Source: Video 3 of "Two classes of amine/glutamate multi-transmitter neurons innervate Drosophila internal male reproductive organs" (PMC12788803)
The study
The authors map the motor neurons that supply the seminal vesicles, accessory glands and ejaculatory duct of adult males, the transmitters they use and the receptors in their target organs, and test which neurons matter for fertility. They also image muscle activity in these organs.

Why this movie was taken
It is part of a set of calcium recordings from different organs of the tract. The organ here is the ejaculatory duct, the single tube that sperm and seminal fluid pass through during mating. It is wrapped in skeletal muscle over a secretory epithelium. The flies carry MHC-GCAMP8m, a calcium sensor expressed only in muscle (myosin heavy chain promoter) and brighter when calcium rises. No stimulus or treatment is described. Single greyscale panel, with no labels, clock or scale bar. The frame interval, scale, microscope, orientation of the duct and exact preparation are not stated for this movie. Many frames in the file are repeats (about 269 of 804 are distinct).

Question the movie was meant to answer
Does muscle calcium in the ejaculatory duct change over time, and if so where, and does the organ's shape change with it?

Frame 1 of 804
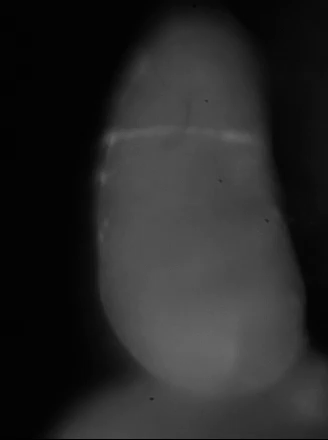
The ejaculatory duct is a secretory tube inside a coat of skeletal muscle: its epithelium adds seminal fluid, and its muscle probably squeezes the contents onward during mating. In insect skeletal muscle generally, motor input depolarises the fibre, calcium enters the cytosol and binds troponin, and the fibre shortens. MHC-GCAMP8m reports the calcium step in muscle only, so the recording can test whether fibres activate together, singly or in a travelling wave, and whether the duct narrows or shortens when they do. With no stimulus described, any activity may be spontaneous or driven by nerve still attached.

At the start, most of the muscle coat looks quiet, with a dim, diffuse signal that fits resting calcium, perhaps with some tissue autofluorescence. The exception is a narrow band running across the duct in its tapering part, with a few small bright spots along one flank. The band's course suggests one or a few circumferential fibres with raised calcium, and the spots may be similar fibres seen edge-on where they curve around the side. A single frame cannot exclude fibres that simply hold more sensor, or a fold. The wide end glows more broadly, possibly because more tissue lies in the light path there. The outline is smooth, with no constriction at the band, so there is no sign of strong local contraction.

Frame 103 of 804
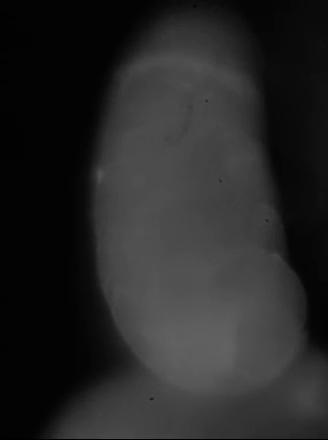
Individual circumferential muscle fibres, or small groups of them, are switching on and off at separate levels of the duct. The original GCaMP band fades almost in place, its half on the bright-spot flank outlasting the other as far as the dark tissue mark, so falling calcium now explains it better than a permanent fold or extra sensor. Meanwhile, a band lights across the wide half and another near the narrow end. A curved band then appears close to the original level, together with a long arc in the wide half. As these fade, a slanting band fires toward the narrow end, and after it a separate arc. The order jumps between levels, so these frames show no single wave sweeping the duct. Probably each fibre or small motor unit fires on its own, from remaining nerve input or spontaneously.

Shape now follows activity locally: the flank opposite the spots becomes notched, with a rounded bulge beyond, where arcs meet it. This fits fibres tightening around soft contents, though some arcs may be creases. The wide part slims by only about 4%, so there is no whole-organ squeeze.

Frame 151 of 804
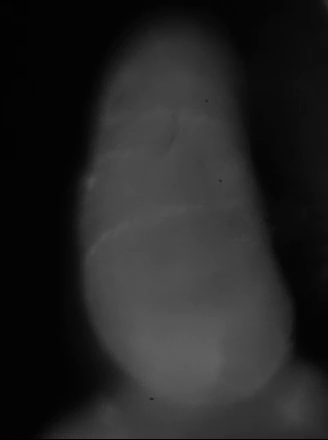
The duct's muscle is still firing band by band, and each calcium transient now shows a clear time course. As the arc near the narrow end fades, a partial band lights in the tapering region together with a band from the opposite flank of the wide half. A nearly full-width band then lights nearer the narrow end, and finally a long oblique one crosses the wide part. Each appears abruptly and, once lit, dims gradually in place, as expected from fast calcium entry and slower clearance. Because activity steps toward the narrow end and then jumps back, it still argues against a single wave. The partial band stops near the dark surface mark, suggesting that some fibres cover only part of the circumference.

The adjoining organ at the wide end also fires: a bright streak appears there just after the partial band, with a small pinch in its edge. Its muscle is therefore active too, and could move the duct.

The earlier notch smooths, so it was probably a reversible local contraction. The narrow half slims by about 7% while the two taper bands are lit, and the wide part keeps its width. The duct also shifts and tilts, which may exaggerate the slimming, and no emptying is visible.

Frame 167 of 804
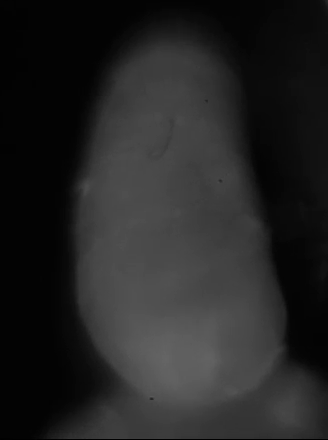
The duct's muscle has entered a lull: the fibres that fired earlier are returning toward resting calcium, and no new full-width band lights up. The band near the narrow end, the weaker one beside it and the long oblique one all dim in place, leaving only traces by the end. This slow, shared fade probably reflects calcium being pumped back into the sarcoplasmic reticulum, as in other skeletal muscle, plus the sensor's own off-rate.

The bright spot on one flank persists and rides with the wall while the bands vanish. My earlier reading of it as an active fibre seen edge-on is therefore weaker; it may be an attachment or other fixed structure. A faint spot on the opposite flank, seen only at the end, could be a fibre starting to fire.

As the bands fade, the narrow end draws back and the middle looks slightly broader. Relaxing circumferential fibres could let the soft tube widen, but the duct also shifts sideways, so tilt may explain this. It shows no sign of emptying.

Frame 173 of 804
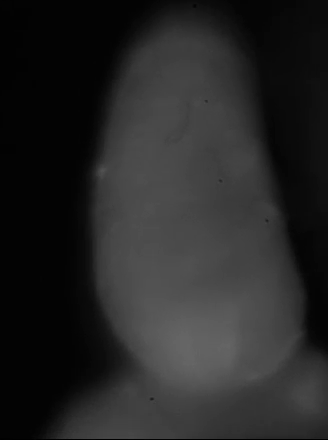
The duct's muscle stays in its lull: no fibre fires a new calcium transient, and the last faint traces of the earlier bands sink into the even resting GCaMP signal. The faint spot on the opposite flank neither brightens nor spreads into a band, so it is probably not a fibre starting to fire. Like the persistent spot across from it, it rides with the wall, and both may be fixed structures.

The duct moves without visible activation of its own coat. Its narrow end, wall spots, surface mark and wide end all travel in nearly the same direction by similar amounts, and the adjoining tissue moves too, while width hardly changes. That fits the whole preparation being carried along, perhaps by neighbouring muscle outside the view or by drift, rather than the duct contracting. My earlier suggestion that relaxing fibres drew the narrow end back is therefore weaker, since bulk movement could produce much of that change.

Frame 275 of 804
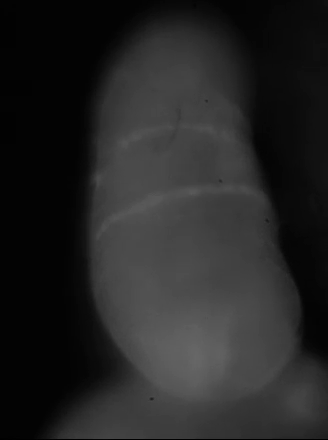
The lull ends and the duct's circumferential fibres fire again, now with some order. A band lights across the taper, over the dark surface mark, at the level and with the curve of a band seen in the first round. As it dims, a partial band appears nearer the wide end, on the flank opposite the wall spot, then a brief faint arc near the narrow tip, then an arc beyond the partial band on that flank. That arc persists while a fainter band lights between the taper and the arc. The taper band then fires again at the same level relative to the mark, followed by a strong, long band across the middle.

The same fibre or small unit therefore probably fires repeatedly after recovering. Twice, activity steps from the taper toward the wide end, opposite to the earlier sequence. My case against any wave needs softening: short local sequences occur, though levels are skipped, the tip arc interrupts one of them and the direction is not fixed. Coupling between fibres or patterned nerve input could explain this, but so could chance order.

The flank indents where the arc lights and bulges just beyond, strengthening the link between calcium and local tightening. The widest part hardly narrows, so contents are probably displaced locally, with no visible emptying.

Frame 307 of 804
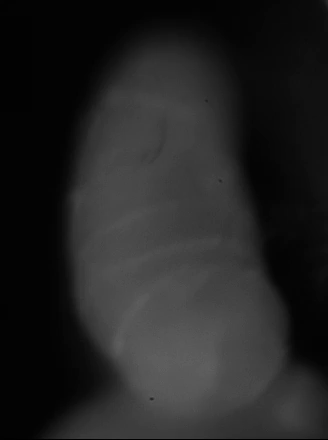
The duct's circumferential fibres now activate together over much of its length, and one group tightens almost like a ring around the wide end. As the taper and middle bands dim, an arc emerges there, first faintly on one flank, then brightly on the other. Both flanks pinch in, setting off a rounded bulb. This is the clearest calcium-linked shape change so far, and probably reflects circumferential tension pressing on soft contents; the duct shows no sign of emptying.

Activity then jumps to the narrow end, where a band slopes opposite to the others, perhaps an obliquely wrapped fibre or one on another face of the tube. Another band follows between the middle band and the arc. Skipped levels and reversals again argue against one wave, although shared input could recruit separate units closely in time.

Finally the bands fade, but softer focus exaggerates this. The whole duct shifts while the pinch remains, so relaxation may lag calcium decline.

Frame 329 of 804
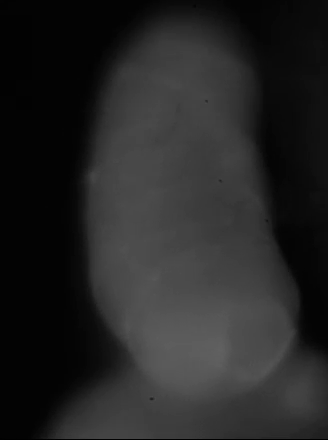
The active fibres now recover almost together, and the ring-like grip on the wide end loosens. The middle bands and wide-end arc first show clearly again as focus returns, so much of the fade at the end of my last note was optical. A short segment on one flank of the middle then lights briefly, probably another part of the coat being recruited. After that the bands dim in place until only traces remain, fitting calcium clearance, though late movement and blur may hide weak signal. The pinch on the arc's flank smooths as the arc fades, consistent with relaxation following calcium.

Recovery is not complete: a bright rim appears on the opposite side of the wide end and persists beside a small notch. It may be a fibre firing edge-on, but a fold catching light is possible.

The duct finally shifts bodily, its wall spot and surface mark moving together. The narrow end looks slightly broader, which could reflect displaced contents or tilt; no emptying is visible.

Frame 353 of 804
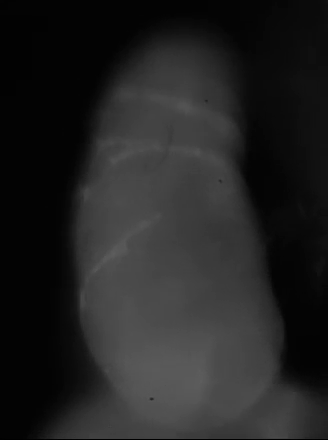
The brief recovery ends with two separate groups of muscle fibres switching on together. A short strand runs from the wall-spot flank of the taper to the dark surface mark, and an oblique band curls around the same flank of the middle. With quiet muscle between them, direct spread along this face is unlikely; shared input or coincidence could pair them. A curved band then lights across the whole taper just beside the short strand, so the taper signal looks forked. Because its two arms switch on at different moments, they are probably separate neighbouring fibres, and the curved one matches the unit that fired there in earlier rounds. The oblique band stops partway across and keeps that endpoint, so it probably marks a fibre's end or its turn out of focus.

All dim slowly as a third, slanting band fires nearer the narrow end. The flank between it and the taper band then bulges, fitting soft contents trapped between two tightening levels. The narrow half slims by about 6% while the wide end keeps its width, as local circumferential tightening would produce, although the duct and adjoining tissue also shift. No emptying is visible.

The wide-end rim fades as its notch smooths, favouring a recovering fibre over a fold.

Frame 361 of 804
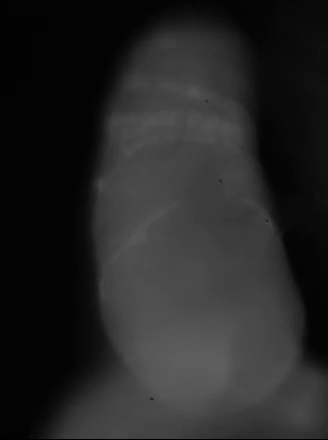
The duct's muscle now recruits fibres between and opposite those already active. A broad new band fires in the quiet gap between the slanting narrow-end band and the forked taper band, spanning most of the width, so it probably includes several neighbouring fibres. It appears abruptly while both older bands dim. The flank that bulged through this gap straightens as the band lights. Tightening there probably pushes the soft contents back, though relaxation of the older bands could contribute.

Meanwhile, a short segment lights on the far flank of the middle and lengthens inward, toward the fading oblique band's inner end. The two could be halves of one arch-like level. Because the second half fires later and a dark gap remains, they are probably separate fibres, supporting my reading of that endpoint as a fibre's end.

The duct also shifts bodily, carrying its wall spot and surface mark, with its wide part hardly changing width. No emptying is visible.

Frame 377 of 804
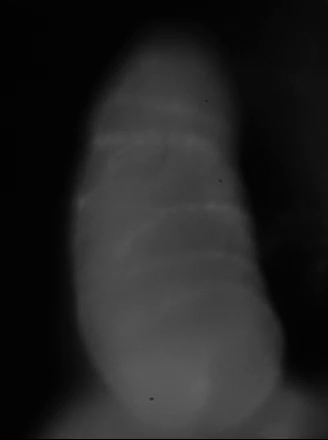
The duct's muscle extends its activity into the wide half, then completes a level that had looked split. Two nested arcs switch on almost together on the far flank, between the middle and the wide end. The flank, smooth before, now bulges just beyond the outer arc, again fitting fibres tightening around soft contents. Their paired onset beside one another, while older bands dim, could reflect shared input or rapid spread between neighbours.

As the outer arc fades, the dark gap between the oblique band and far-flank segment lights, leaving one shallow arch across most of the middle. The bridging band has the level and course of a partial band that fired alone earlier, before any oblique band was active there. It is therefore probably a third fibre joining two others, rather than the missing part of one long fibre. The inner arc dims and then reappears, probably because focus changes as the whole duct shifts.

Nearer the narrow end, the broad band thins to a beaded line and outlasts its neighbours. The bulge softens to a shoulder, but the wide part keeps its width, with no emptying visible.

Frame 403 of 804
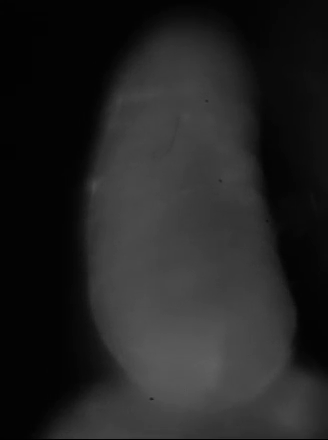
The duct's muscle returns toward rest, level by level, before a new unit fires near the narrow end. The nested arcs fade first. The beaded band and the middle arch's far-flank segment dim more slowly, leaving only traces. This fade probably reflects calcium clearance rather than lost focus, because the dark surface mark sharpens as the bands weaken. The arch's oblique half disappears well before its far-flank half, which again favours separate fibres, or a fibre recovering unevenly, over one uniformly active fibre.

A short band then lights abruptly on the opposite flank, toward the narrow end from the beaded band, and spans only part of the width before dimming. It appears in quiet muscle, so it probably marks independent recruitment rather than spread.

The far flank becomes gently scalloped between the beaded band and the arch and stays uneven as both fade, consistent with relaxation lagging calcium. The narrow end looks slightly broader, but the whole duct also shifts, so tilt may contribute. No emptying is visible.

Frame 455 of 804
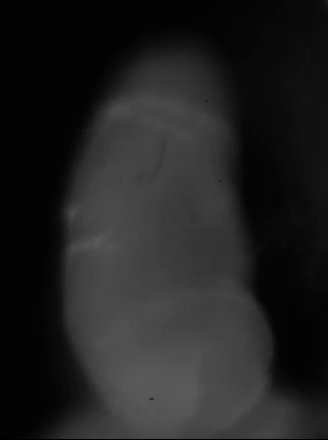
After a short rest, the duct's muscle fires again, this time stepping from the wide half toward the narrow end. The short narrow-end band fades almost completely, confirming a brief transient in one small unit. During the rest only weak signals appear: a faint arc near the tip and a rim along the wide end, where one glowed in an earlier round. A short arc then lights on the far flank of the wide half, followed by a partial band with a frayed inner end on the wall-spot flank of the middle. Finally a slanting band, and just after it an arc beside it, light near the narrow end. These levels are separate and the first two lie on opposite sides, so staggered recruitment is more likely than a wave spreading through the coat.

By the end, the far-flank arc has dimmed at its flank but reaches faintly across much of the duct; calcium may have spread along the fibre, or neighbours may have joined in, though focus could contribute.

The far flank pinches where the arc fires and rounds into a bulb beyond, again linking calcium to local tightening. The duct also shifts bodily, but its greatest width hardly changes, with no emptying visible.

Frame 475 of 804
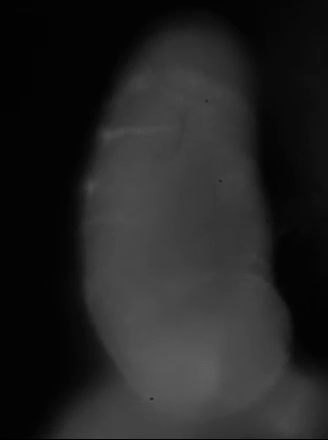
The duct's muscle re-fires at one level, then activates another while the rest recover. The far-flank arc of the wide half brightens again, with a short segment beside it on the side nearer the middle. The narrow-end bands and frayed band do not brighten with it, so a second local calcium transient is more likely than a focus change. The narrow-end bands then dim quickly, the frayed band more slowly.

As these fade, a thin band switches on between the narrow-end bands and the wall spot, running from that flank to the dark surface mark. Its level, course and inner end match the short strand that formed one arm of the earlier forked taper band. This time it fires without the curved band beside it, which supports my reading of the fork as two fibres. It keeps this inner end while the duct shifts bodily, so the fibre probably ends or dives there. It lights in quiet muscle, again favouring separate recruitment over a travelling wave.

The arc fades to a trace with a small spot on its flank, yet the pinch and bulb remain. Tension may outlast the calcium signal, or weak activity may sustain it. No emptying is visible.

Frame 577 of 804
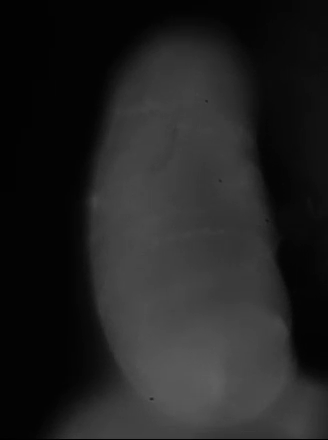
The duct's muscle passes from near-rest into one of its broadest recruitments yet, then recovers. The thin taper band fades first. A curved fibre then lights along the wall-spot flank of the wide half, followed by a strong beaded band across the taper and a long arch across the wide half. As the taper band dims, two nearly continuous arches light between these levels, one after the other. Activity therefore fills in the middle after both sides have fired, arguing against a single travelling wave. The near-continuous arches show that activation can extend across most of the visible face, through long fibres or aligned neighbours.

As the bands dim, consistent with calcium clearance, two more units fire: a thin beaded band across the middle, at a level that has fired before, and a short band near the narrow end on the wall-spot flank. Recovery at one level thus overlaps recruitment at another.

The wide end narrows by about 7% after its fibres fire, the clearest sign so far that the coat squeezes part of the organ. The old far-flank pinch softens, and a notch with a bright edge forms closer to the wide end, where a different level has probably tightened. The narrow half broadens late in the round, perhaps from displaced contents, though tilt could contribute. No emptying is visible.

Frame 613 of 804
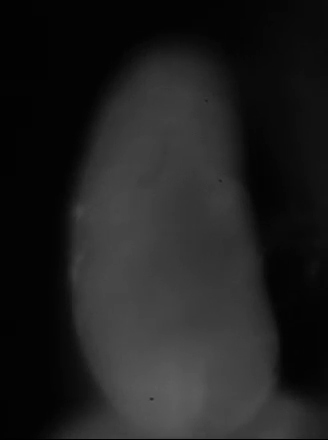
The duct's muscle completes its recovery and enters another lull, with no strong band firing. The beaded middle band and the taper traces vanish early, while the dark surface mark is still visible, so calcium clearance explains their loss better than defocus. A very faint arc may then light near the narrow tip and disappear, probably a weak, brief transient at most.

The wide end relaxes more slowly. Its far-flank notch and bright edge outlast most of the bands, then smooth into a rounded contour, and the wide end regains about half of the width it had lost. This supports my reading of reversible tightening whose mechanical effect outlasts the calcium signal. The narrow end briefly looks squarer as this happens, perhaps from soft contents redistributing, though tilt could do the same.

Finally, the tip, wall spot, surface mark and wide-end flank shift together, so the whole duct is being carried rather than shortening. Short bright streaks appear on the wall-spot flank, toward the wide end from the spot. They may be fibres starting to fire edge-on, but tilt or changed focus could expose them. No emptying is visible.

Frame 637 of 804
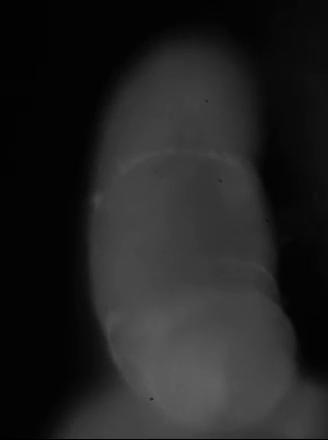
The lull ends with two distant levels of the duct's muscle firing together: an arch across the taper at the dark surface mark, and a broader, diffuse arc across the wide half. The muscle between them stays quiet, so direct spread along this face is unlikely; shared input or coincidence could pair them. The taper arch has fired at this mark in several earlier rounds with the same curve, supporting repeated activation of the same unit.

As these persist, a short pair of arcs lights on the far flank, toward the middle from the wide arc. A small hooked fibre lights on the opposite flank and extends along the wall. The wide arc then dims first and the taper band thins, probably through calcium clearance.

The wide end tightens as its arc fires: it becomes about 6% narrower, the far flank draws inward, and the crease at the arc sets off the end as a bulb. It stays narrow as the arc fades, fitting tension that outlasts calcium. The narrow end broadens slightly beyond the taper band, perhaps from displaced contents, though the duct shifts and may tilt. No emptying is visible.

The earlier wall-spot-flank streaks fade without becoming bands, so they were probably not fibres starting to fire.

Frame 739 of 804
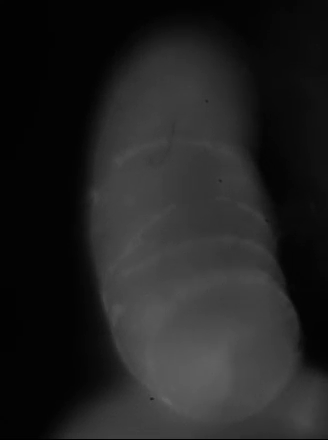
The duct's muscle goes through a scattered round of firing, nearly rests, then recruits fibres from the taper to the wide end. A strong oblique band first lights across the middle as the taper and wide-half bands fade. Activity then jumps to a band near the narrow tip, followed by a rim along the wide end and brief, short segments on either flank, again without one continuous wave.

While the last far-flank segments are dimming, an oblique fibre lights on the wall-spot flank of the middle. The taper fires again at the dark surface mark only later, as the oblique signal is already weakening. A long arch then crosses the wide half, followed by a second arch nearer the end together with a far-flank counterpart of the oblique fibre, leaving a dark gap. The oblique fibre has the course and endpoint of the one in an earlier round, where it also preceded its counterpart. This favours separate fibres, although two rounds are too few to establish a fixed order.

The wide end recovers its width and its bulb flattens as the earlier bands fade. It then narrows again by about 5% as the new arches light, and the bulb is set off once more. That repeated cycle strengthens the link between calcium and local, reversible tightening, though the duct also shifts. No emptying is visible.

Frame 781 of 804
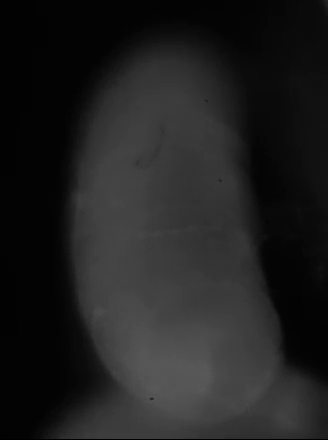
The duct's muscle recovers from its broad recruitment, with one more fibre or small group firing as the others clear calcium. The oblique half in the middle fades first, then the taper band and wide-half arches. Meanwhile, a new band lights abruptly across the middle to the far flank. It lies slightly toward the wide end from the fading far-flank segment and matches a band that fired at this level in two earlier rounds, so it is probably a distinct recurring unit rather than a bridge between the halves. It holds its signal longer than most bands, then dims to a beaded trace that outlasts its neighbours. The dark surface mark is clear at the end, so defocus alone cannot explain the lost bands.

The wide end narrows a little further after its arches have peaked, then regains most of its width as the bulb softens to a shoulder, again fitting tension that develops and relaxes after calcium. The narrow half becomes about 6% broader over the same period, which could be displaced contents or tilt. No emptying is visible.

The hooked signal on the wall-spot flank dims but persists and rides with the wall, so my earlier reading of it as purely an active fibre is weaker; part may be a fixed structure or fold.

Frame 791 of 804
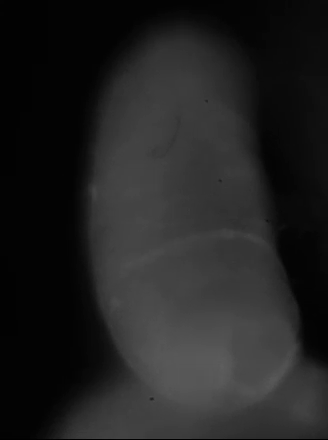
The duct's muscle barely reaches rest before it recruits a new level. The beaded middle trace clears, then a faint oblique streak appears on the wall-spot side of the middle, and almost at once a long arch lights from there to the far flank. The arch lies toward the wide end from the lost trace and slopes more steeply, so it is probably a different fibre or unit; it follows the course of the first wide-half arch of the last broad round. The early streak could be its oblique half leading again, but this time no dark gap separates the halves. One long fibre, or closely aligned fibres firing almost together, could produce this.

Before the full arch, a rim brightens along the far flank of the wide end. It has glowed here in several earlier rounds, which fits a recurring fibre, although movement could bring a fold into view. A slight corner forms beside the rim, suggesting at most weak local tightening. The whole duct shifts bodily, with its width nearly unchanged and no emptying visible.

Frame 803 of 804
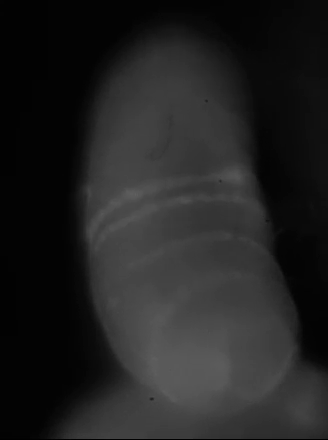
The duct's muscle ends the recording in another broad recruitment, with four levels showing raised calcium together. After the middle arch, a faint arch curls around the wide end. Activity then jumps back toward the narrow end, where a nearly full-width band lights just beyond the wall spot, followed by a parallel band in the gap between it and the dimming middle arch. This outward, back and fill-in order again argues against one travelling wave. The two new bands converge at the wall-spot flank, so they may be neighbouring fibres sharing an insertion or input. The second matches a middle band of earlier rounds. The first is brightest at the far flank, perhaps because fibres overlap or turn edge-on there.

The wide-end rim dims and its corner softens, favouring a recovering fibre over a fold. The narrow half swings slightly toward the wall-spot flank while the wide end barely moves, which could reflect bending or tilt.

Overall, muscle calcium changes repeatedly at separate levels, with notches, bulges and reversible narrowing of parts of the duct by several per cent, but no whole-duct squeeze or visible emptying. In the isolated female tract of this fly, organs wrapped in circular striated muscle keep their own myogenic rhythms (PMC1526757), so intrinsic firing is plausible here. Without manipulation, it cannot be separated from nerve-driven firing.

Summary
The ejaculatory duct is a secretory tube in a coat of skeletal muscle. In skeletal muscle generally, calcium entering the cytosol triggers shortening; MHC-GCAMP8m reports that calcium. Here, mostly circumferential fibres, or small groups, fired separately. One band was active at frame 1, and others then switched on at scattered levels, typically within one distinct image, and dimmed in place over many (frames 1–151). The adjoining organ also fired, near frame 115. A lull followed (151–185). Firing resumed from 187 and became broad by 307, when the wide end was pinched into a bulb. Alternating partial recovery and recruitment followed (307–475), then near-rest around 503, a broad round by 577 and another lull by 613. Further rounds filled 619–803, ending with four levels active together. Many bands recurred at the same level and with the same course, suggesting discrete, reusable units. Flanks notched or bulged near active fibres, and parts of the duct narrowed by several per cent and recovered, sometimes after calcium fell. Real time is unknown because the frame interval is not stated.

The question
Muscle calcium clearly changes over time. It rises in narrow bands from near the tip to the wide end, as shown by frames 1, 275, 377 and 803, against near-rest at 173, 503 and 613. Bands skip levels and reverse order, so no single wave sweeps the duct.

Shape changes with it, locally and modestly. Pinches and bulges accompany active fibres (275, 307, 377). The wide end narrows by about 5–7% after its arcs fire around 521, 619 and 737, then recovers; other wide-half arcs (287, 365, 457) indent the flank with little narrowing. The narrow half slims by about 6–7% while its bands are lit (121–145, 337–355). The narrow half tends to be broader when the wide end is narrower, which could mean that contents move between them. No whole-duct squeeze or emptying is visible. Bodily movement, tilt and focus changes limit these measurements, and one view cannot give volume. The source of the activity is not answered.

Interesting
1. The same units fire again and again. The arch at the surface mark lights six times with the same curve (55, 187, 257, 337, 619, 721), a beaded middle band three times (233, 553, 751), and an oblique fibre twice (335, 707), each time before its far-flank counterpart. This could mean fixed motor units or fibres with their own rhythm. Confidence: high for repeated levels, low for order. Test: motion-corrected, timed recordings with single motor neurons labelled or activated.

2. Distant levels sometimes fire together while muscle between them stays quiet (335, 619). Shared innervation could explain this, but with so many separate onsets, independent firing would produce a similar number of coincidences. Spread around the hidden face is also possible. Isolated female tracts show myogenic rhythms (PMC1526757), so nerves may not be needed. Confidence: high that it happens, low on cause. Test: all-round imaging before and after cutting nerves or blocking transmission, comparing co-firing with chance.

3. Narrowing and pinches lag and outlast the local calcium signal (475, 577–613, 637–659, 745–781). Slow relaxation, viscous contents or calcium below detection could explain this. Confidence: moderate for the delay, low for mechanism. Test: measure local diameter and calcium together in a stabilised duct, then repeat after draining its contents.

